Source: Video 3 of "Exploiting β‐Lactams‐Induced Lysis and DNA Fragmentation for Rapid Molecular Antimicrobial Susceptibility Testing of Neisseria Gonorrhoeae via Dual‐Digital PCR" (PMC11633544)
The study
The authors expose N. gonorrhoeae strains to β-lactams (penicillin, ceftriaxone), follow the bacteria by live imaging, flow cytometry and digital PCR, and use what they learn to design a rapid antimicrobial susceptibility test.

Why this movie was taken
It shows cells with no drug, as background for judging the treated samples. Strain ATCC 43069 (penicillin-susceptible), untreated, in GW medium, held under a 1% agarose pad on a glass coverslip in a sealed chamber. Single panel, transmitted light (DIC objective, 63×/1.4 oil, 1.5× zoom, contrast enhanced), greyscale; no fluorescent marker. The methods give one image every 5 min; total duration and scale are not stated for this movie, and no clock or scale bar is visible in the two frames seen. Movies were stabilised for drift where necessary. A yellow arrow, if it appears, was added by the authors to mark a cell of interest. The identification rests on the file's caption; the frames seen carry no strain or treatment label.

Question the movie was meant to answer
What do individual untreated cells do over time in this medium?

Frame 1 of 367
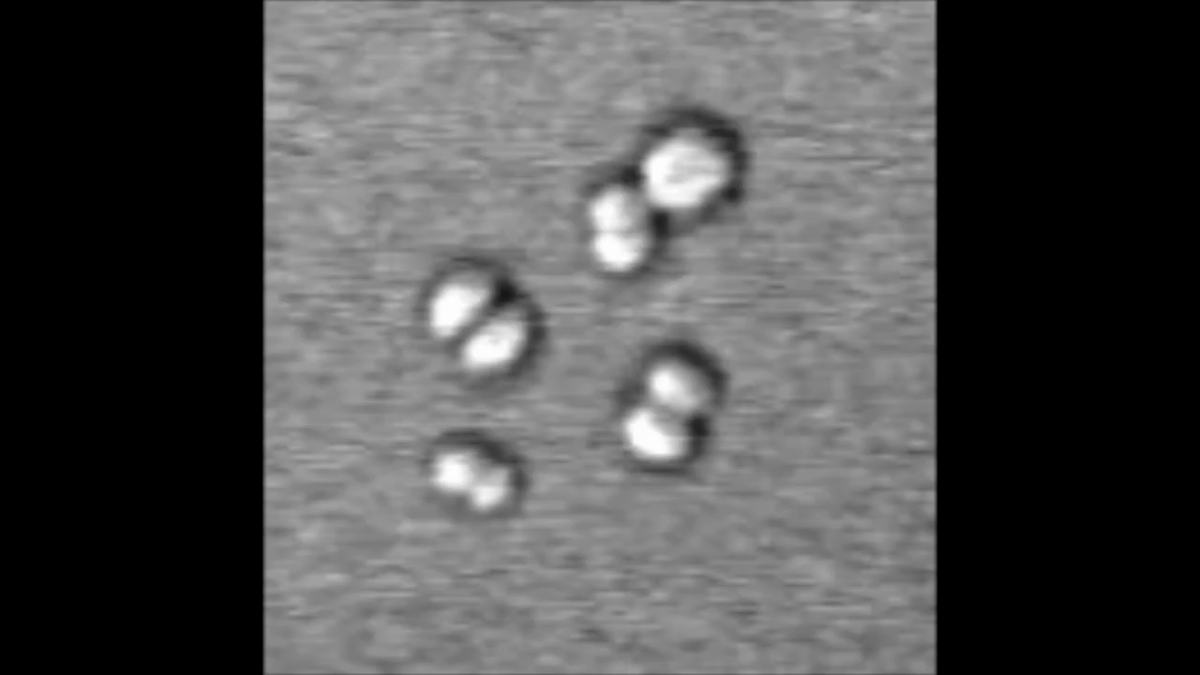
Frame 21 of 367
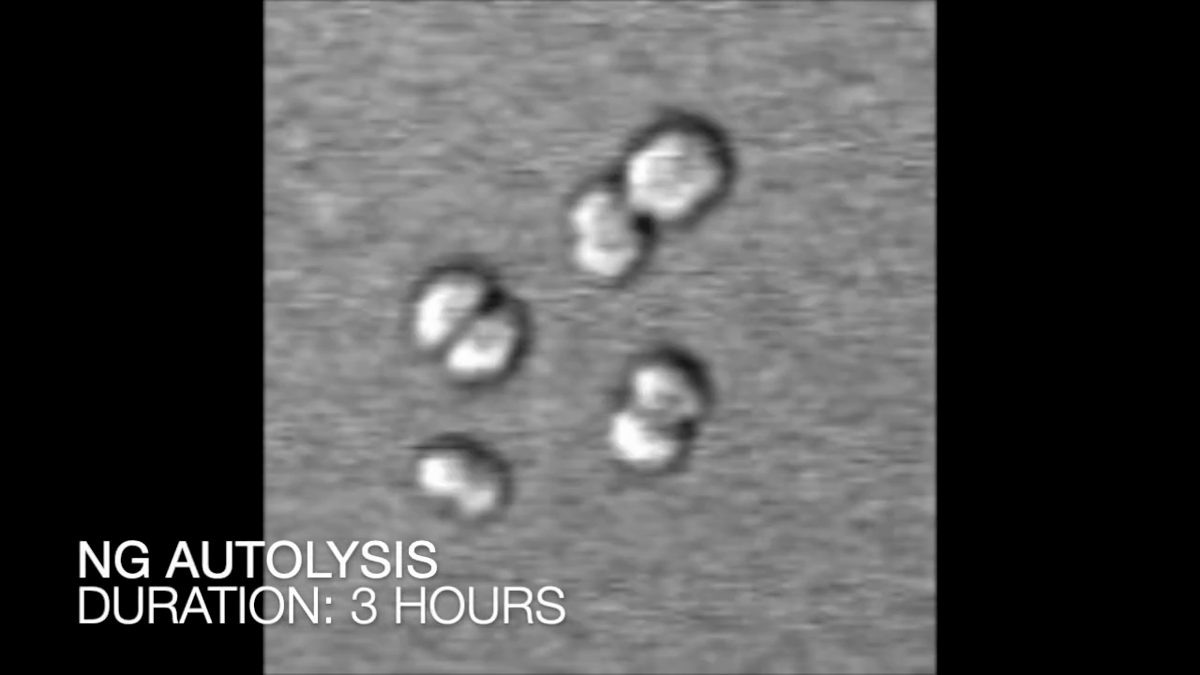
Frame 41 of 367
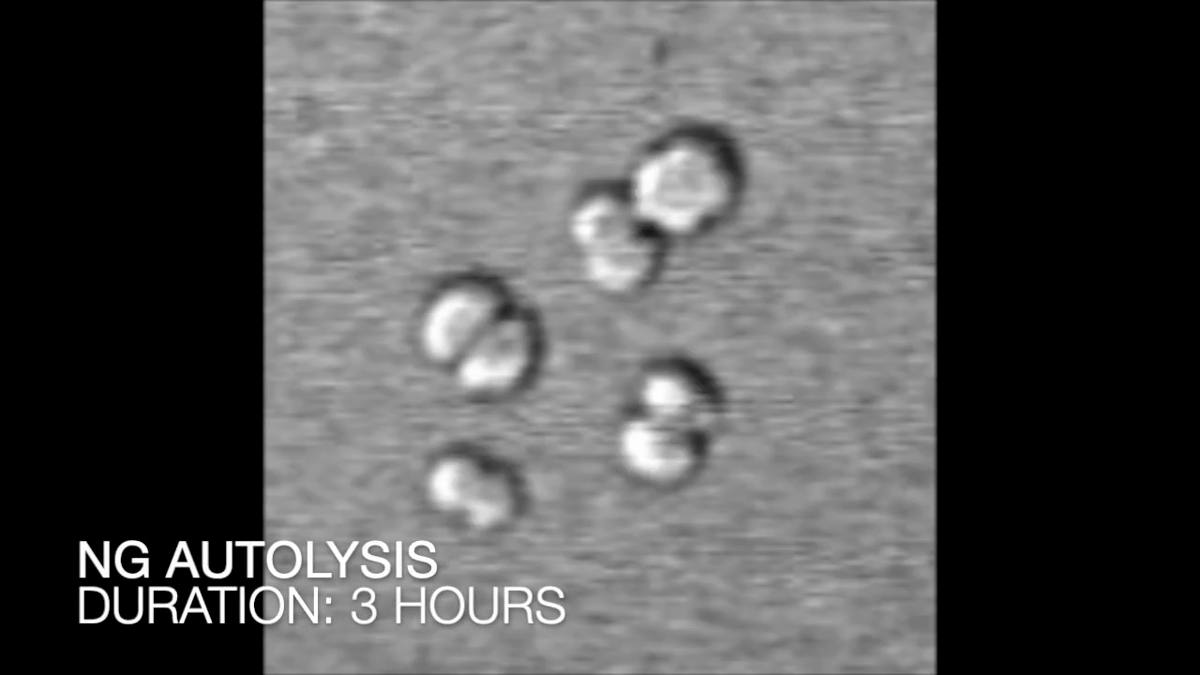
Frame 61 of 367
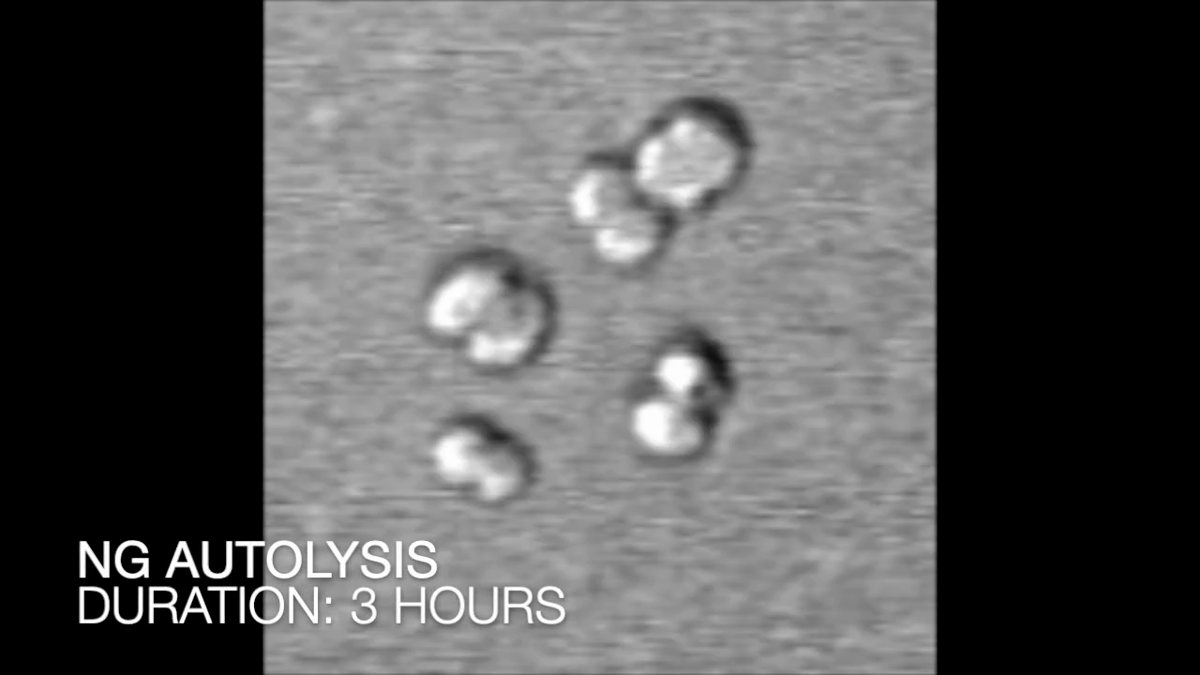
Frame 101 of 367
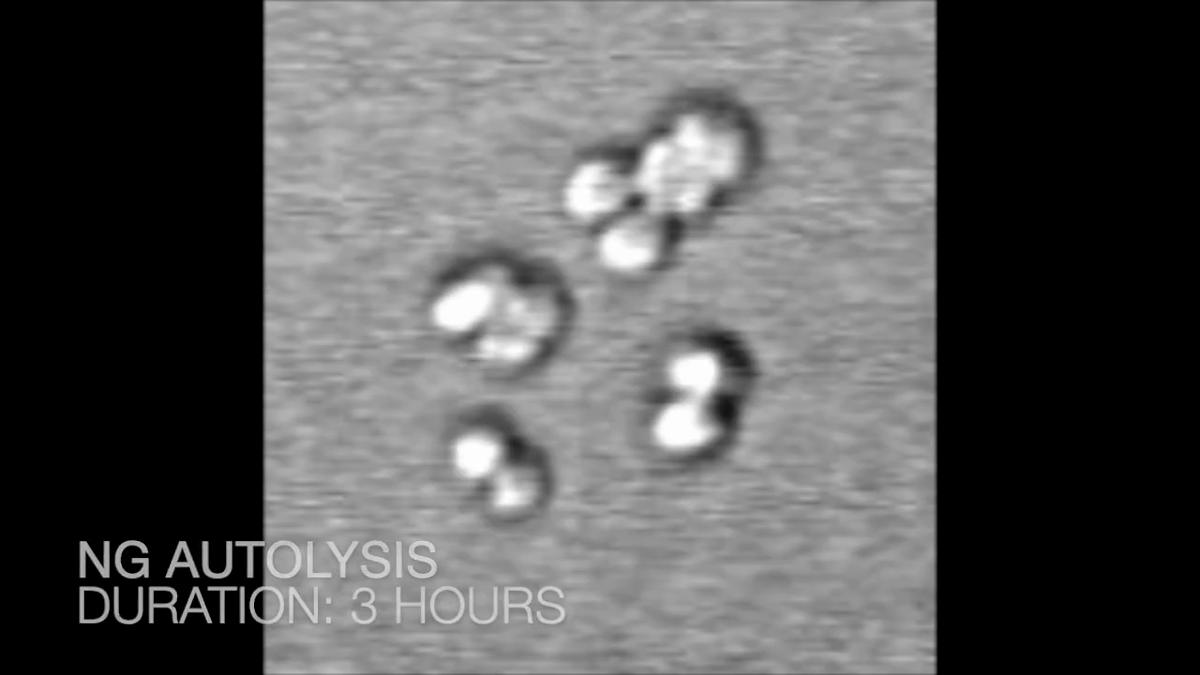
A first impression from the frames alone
The one cell that lyses is the one that began large and unconstricted, and it passes through lobed, smooth-sphere and empty-sac stages. Seen: at frame 1 this is the only body without a clear cleft and it is larger than any single daughter nearby. It lengthens and becomes lobed by 101-111, and its lobes fade at 121. By 134 it is a smooth sphere with a thin rim, which it still is at 155, and at 161-165 it is a faint outline. From the notes, the spherical stage lasts about 15 minutes and the emptying takes one 5-minute step. Established: local loss of peptidoglycan stiffness lets turgor round a cell, and gonococci autolyse without drug. Inference: the cell may already have been failing to septate when the movie began, so early size and lack of a cleft might predict drug-free lysis. The smooth sphere could be a warning stage. With one cell this is a hypothesis, not a rate.

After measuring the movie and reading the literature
An undivided gonococcus rounds up, then bursts
In one drug-free gonorrhoea culture, the single body of five that burst showed no dividing cleft at the start, became scalloped, turned within 5 minutes into a round ball that lasted 10 to 20 minutes, then emptied within 5 minutes to a ghost; one burst body cannot show that size or a missing cleft predicts bursting.

First, the limit: the proposed prediction cannot be tested. One of five starting bodies in one untreated movie lysed, there is no second untreated movie, and no wall or membrane label.

Gonococci grow as pairs and are known to lyse without drug. The first reader proposed that the lysing body was large and uncleft from the start and passed through lobed, spherical and empty stages.

The sequence is real in this body. The video holds 37 images at 5-min steps. At time zero it is the only body of five without a visible cleft. Shallow scallops appear by 15-35 min, earlier than stated, and do not become separate cells, whereas the left pair reaches four lobes. Between 60 and 65 min the scallops vanish: fitted edge radius steps from 36 to 52 px and departure from a circle falls from 0.166 to 0.076, with no step in the left pair. Texture falls from 13.9 to 6.7 while neighbours keep theirs. It stays round at 70 and 75 min, with faint internal rings, then drops to background at 80 min, leaving a ghost to the end.

Some measurements cut the other way. The body was about as round at 10-30 min, the median residual hardly changed, and low texture also occurred in the surviving left pair at 30 min. Contrast fell across the field at 65 min, so that image is partly defocused. I claim no swelling volume.

'Large' is wrong as a comparison with whole pairs: 12,704 px against 14,196 and 13,668 px for two survivors. It could be one overgrown cell or a pair on end with its cleft hidden. In the resistant-strain movie one body without an obvious cleft divided, though strain and size differ. In the penicillin movie one pair emptied in a single step without a round stage.

The cause is inferred. Failed or incomplete septation followed by wall failure fits the joint loss of scallops, and fits known biology: mutants lacking AmiC, NlpD or LtgC share wall and outer membrane, and MinC loss is reported, by title, to cause lysis. A normal tetrad seen end-on is nearly as likely. The nearest opened paper shows periplasmic expansion and ghosts in wild-type autolysis in buffer, in fixed cells. The source paper reports this autolysis only as background for free DNA, and I found no description of stages in the text or in Figs 1-2.

What remains is one time-ordered drug-free lysis. Many untreated cells imaged every few seconds with membrane and wall labels would settle whether septa were absent and whether rounding is general.

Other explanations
1. Normal pair or tetrad seen end-on, lysis unrelated to division. For: area equals a diplococcus; a cleft parallel to the glass would be hidden; scallops at 35-60 min resemble a tight tetrad. Against: all indentations vanish together, though a shared outer membrane explains that too. Untested (no z-stack). About 0.35.
2. Cell damaged or wall-weakened before imaging, with the missing cleft a symptom. For: abnormal from the first image, about 5 min after mounting. Against: four neighbours on the same pad divide. About 0.2, and overlaps with the preferred account.
3. Focus or contrast artefact. For: contrast drop at 65 min. Against: round stage persists at 70-75 min with sharp neighbours, radius step absent in the left pair, ghost follows. Under 0.05.
4. Early size or missing cleft predicts lysis. Size: evidence against (two larger pairs survived). Cleft: 1 lysed of 1 uncleft here, 0 lysed of 1 in S2 (another strain, smaller body). Not supported and not testable.

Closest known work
Nearest opened: PMC11798529 (passages): gonococcal autolysis through nap-island peptides and LtgA; electron microscopy of wild type in HEPES buffer shows dense cytoplasm, periplasmic expansion and ghost cells. Same: drug-free lysis to ghosts with an expanded-envelope state. Differs: fixed populations in buffer; no time order in one growing cell; no link to septation in the passages read. What is left as new: one time-ordered sequence in medium with step durations.
PMC6365954 and PMC6164560 (passages): loss of AmiC, NlpD or LtgC gives clumps sharing wall and outer membrane; PMC6164560 lists Garcia & Dillard 2006, whose title says AmiC can promote autolysis. Differs: mutants.
PMC7083599 (passages): N. meningitidis LtgA helix-30 mutant with division and separation defects and ghost cells; authors saw no physical evidence of lysis. Differs: mutant, species, fixed cells.
PMC5727935 (passages): cites Ramirez-Arcos et al. 2001, 'Deletion of the cell-division inhibitor MinC results in lysis of Neisseria gonorrhoeae'; not available to me, known by title only.
PMC11633544 (source, opened).

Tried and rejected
Watershed separation of the touching cells merged them; discarded. Straight-line cut: usable at 0-45 min, poor at 50-75 min and for the ghost. Bright-area shape: misled by DIC shading. Radial edge fit with the left pair as control: kept, with its contrary results reported. Focus artefact: rejected on neighbours. 'Larger than the others': rejected against whole pairs. Ten searches found no matching single-cell sequence; they cover only open PMC titles and abstracts.

